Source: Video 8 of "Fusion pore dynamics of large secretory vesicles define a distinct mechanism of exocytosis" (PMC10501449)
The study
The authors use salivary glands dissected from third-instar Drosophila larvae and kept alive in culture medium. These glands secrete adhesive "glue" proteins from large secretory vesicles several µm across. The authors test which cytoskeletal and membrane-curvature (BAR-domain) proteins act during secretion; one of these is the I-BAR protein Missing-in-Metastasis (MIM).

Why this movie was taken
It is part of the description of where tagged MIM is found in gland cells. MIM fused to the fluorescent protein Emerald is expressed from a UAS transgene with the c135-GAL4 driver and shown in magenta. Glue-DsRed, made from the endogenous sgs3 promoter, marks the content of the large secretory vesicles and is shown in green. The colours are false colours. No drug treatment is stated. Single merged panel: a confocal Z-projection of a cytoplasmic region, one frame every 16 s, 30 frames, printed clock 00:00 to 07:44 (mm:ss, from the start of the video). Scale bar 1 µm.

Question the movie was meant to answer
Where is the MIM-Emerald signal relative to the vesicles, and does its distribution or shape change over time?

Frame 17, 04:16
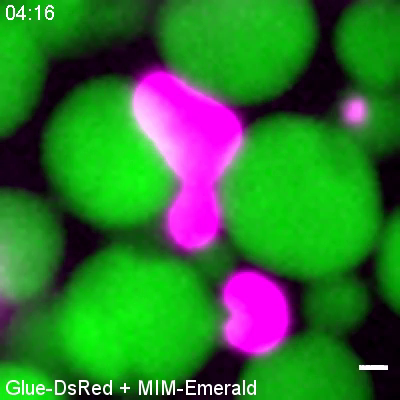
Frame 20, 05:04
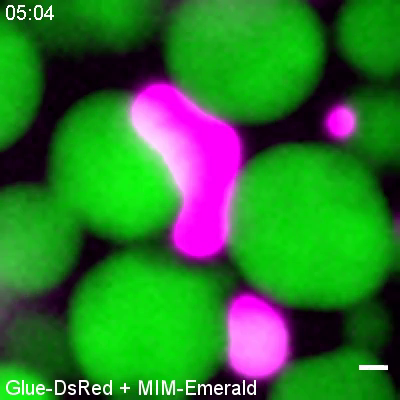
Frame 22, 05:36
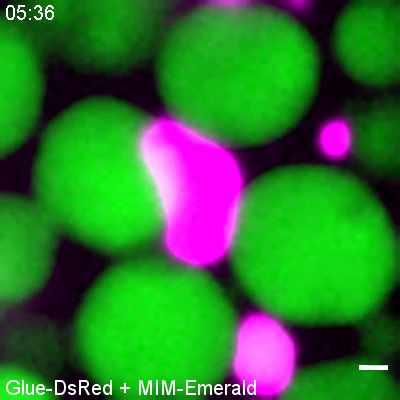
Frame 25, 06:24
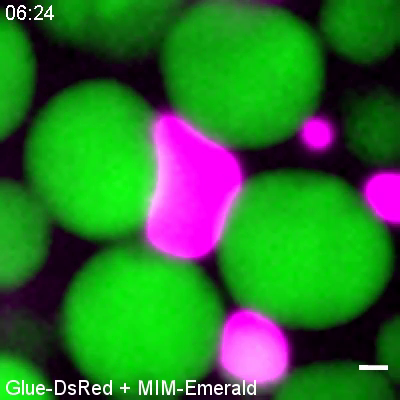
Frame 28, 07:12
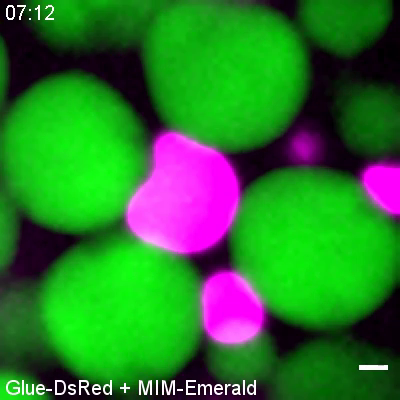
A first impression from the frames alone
A small glue vesicle may indent, pass through or be wrapped by a MIM body, then leave from another side. Frames: a narrow notch deepens at 04:00–04:16 with a small glue profile at its mouth. The notch closes by 04:48 as a round glue patch about 1.7 µm wide appears within the MIM outline. The patch lies mostly inside that outline until about 06:24, then retreats to the lower end, where a separate small vesicle emerges by 06:56–07:44. The simplest reading is a vesicle sliding above or below. The order of indentation, overlap and exit also fits a soft droplet that wets, partly wraps and releases a vesicle. The projection cannot separate these, and the entering and leaving profiles may be different vesicles.

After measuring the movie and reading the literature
Glue vesicle dents, then overlaps, MIM droplet
In one event, a small glue vesicle and a soft cluster of the protein MIM touch, the cluster is briefly dented, the two then overlap in the flattened image for about two minutes, and the cluster (not the vesicle) moves away; nothing measurable shows that the vesicle was wrapped.

The test that would decide this, z-slices showing whether MIM lies around the vesicle, cannot be run: the movie is a projection and MIM is saturated in most core pixels. The one substitute I could run came out against wrapping. What follows rests on one event.

In these gland cells, tagged MIM collects in bright, soft-looking bodies squeezed between glue vesicles. The first reader saw a small vesicle dent the lower body, appear within it, and leave. The sequence is visible, but its ending was misread.

The dent is in the MIM channel alone. It reaches 4.5 and 6.0 pixels in frames 16-17 against a 2-pixel floor, about 0.2 µm, and is gone by frame 19. A dim glue bump lies there. Such dents are not rare: another small body reaches 7.1 pixels and the upper body 9.4 before it merges. In the glue channel one small profile can then be followed to the end. Its overlap with MIM rises from about 0.2 to 0.95-1.00 in frames 18-25 and falls to 0.20 by frame 30.

The uncovering is due to MIM. In frames 25-28 the body moves about 1.2 µm upward relative to neighbours, while the vesicle hardly moves; the vesicle shifts only afterwards.

Was it inside? If the droplet wrapped the vesicle, its edge might follow the vesicle's edge. It does so no better than randomly placed circles of the same size, in 0 of 6 frames. That does not exclude cupping in depth, but removes the evidence I first leaned on. Complete overlap is also ordinary: a MIM spot sits within a much larger glue disc and emerges, and one Video 9 cluster passes through full overlap with no dent. I favour contact, slight denting and sliding above or below (about 70%, inferred). Partial cupping has about 18%, complete engulfment 5%.

Cupping stays open mainly because of the paper itself: Fig. 5B, in fixed tissue, shows a MIM ring around one glue vesicle and a crescent around another. The ring is described as a putative fusion site and the crescent is undiscussed. The authors already report mobile, merging, splitting, liquid-like clusters. Fig. S5 adds rescue frequencies only. Wetting of membranes by condensates is known elsewhere.

What remains new is small: one live, brief dent and overlap between a MIM body and a vesicle, with mechanism and depth untested.

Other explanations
(a) Partial wetting or cupping in z, then retraction: about 18%. FOR: the notch; Fig. 5B, fixed correlative image, has a MIM ring round one glue vesicle and an undiscussed crescent round another. AGAINST: chance-level conformity in 6 of 6 frames; no comparable dent in V9; fluorescence in Fig. 5B is stretched and registered, and the ring is a putative fusion site. (b) Complete engulfment and release: about 5%. FOR: 0.95-1.00 overlap for eight frames (18-25). AGAINST: same conformity test; at frame 21 about 5% of the circle lies outside MIM; exit is by MIM movement; full overlap occurs for geometrically trivial reasons elsewhere. (c) Two different vesicles: about 5%. FOR: a second small profile above-left in frames 15-20; early fits weak. AGAINST: both profiles are separately visible in 17-19 and the lower persists. (d) The notch is just spontaneous shape change, or the vesicle's push is from the larger left neighbour: about 2% as the whole account, but more likely as a contribution, because dents of 7-9 px occur in other bodies.

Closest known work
Nearest: PMC10501449 (source; opened): same MIM clusters and glue vesicles, liquid-like merging and splitting, and a fixed ring and crescent (Fig. 5B). Left as new: only one live, brief dent with projected overlap, and MIM withdrawal. PMC8315427 (review, opened at passages): condensates wet membranes and can hold or be coated by vesicles; mainly small vesicles and model systems. PMC8433588 (opened at passages): micrometre droplets wet and deform plant vacuole membranes in vivo, from inside the organelle. PMC11615175 (opened by text search): MTSS1 review, no match for condensate, phase separation or cluster. Seen only as search openings, not opened: PMC10593750 and PMC7801664 (synapsin condensates with synaptic vesicles), PMC9354246 (coacervates and liposomes, reversed geometry), PMC11574277 (adaptor condensates on mitochondria).

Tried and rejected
Edge conformity as evidence for wetting (my earlier reading of 31-51% of angles): withdrawn, because random placement of the same circle does as well (medians 0.22-0.54; 0 of 6 frames significant). Dent depth as exceptional: withdrawn; other bodies reach 7.1 and 9.4 px; larger values (13-40 px, upper body frames 14-21) reflect its merger. MIM displacement from brightness: impossible, saturated. Projected area as volume: rises 3380 to 4727 px (frames 15-17) before full overlap, and 2670 to 3983 px (10-13) with almost no overlap. Hull deficit in frames 20-25: spoiled by the label. Co-movement in 19-25 as capture: vesicle (0.41, 0.34) and MIM (0.30, 0.20) µm relative to neighbours, but neighbours themselves differ by over 1 µm.

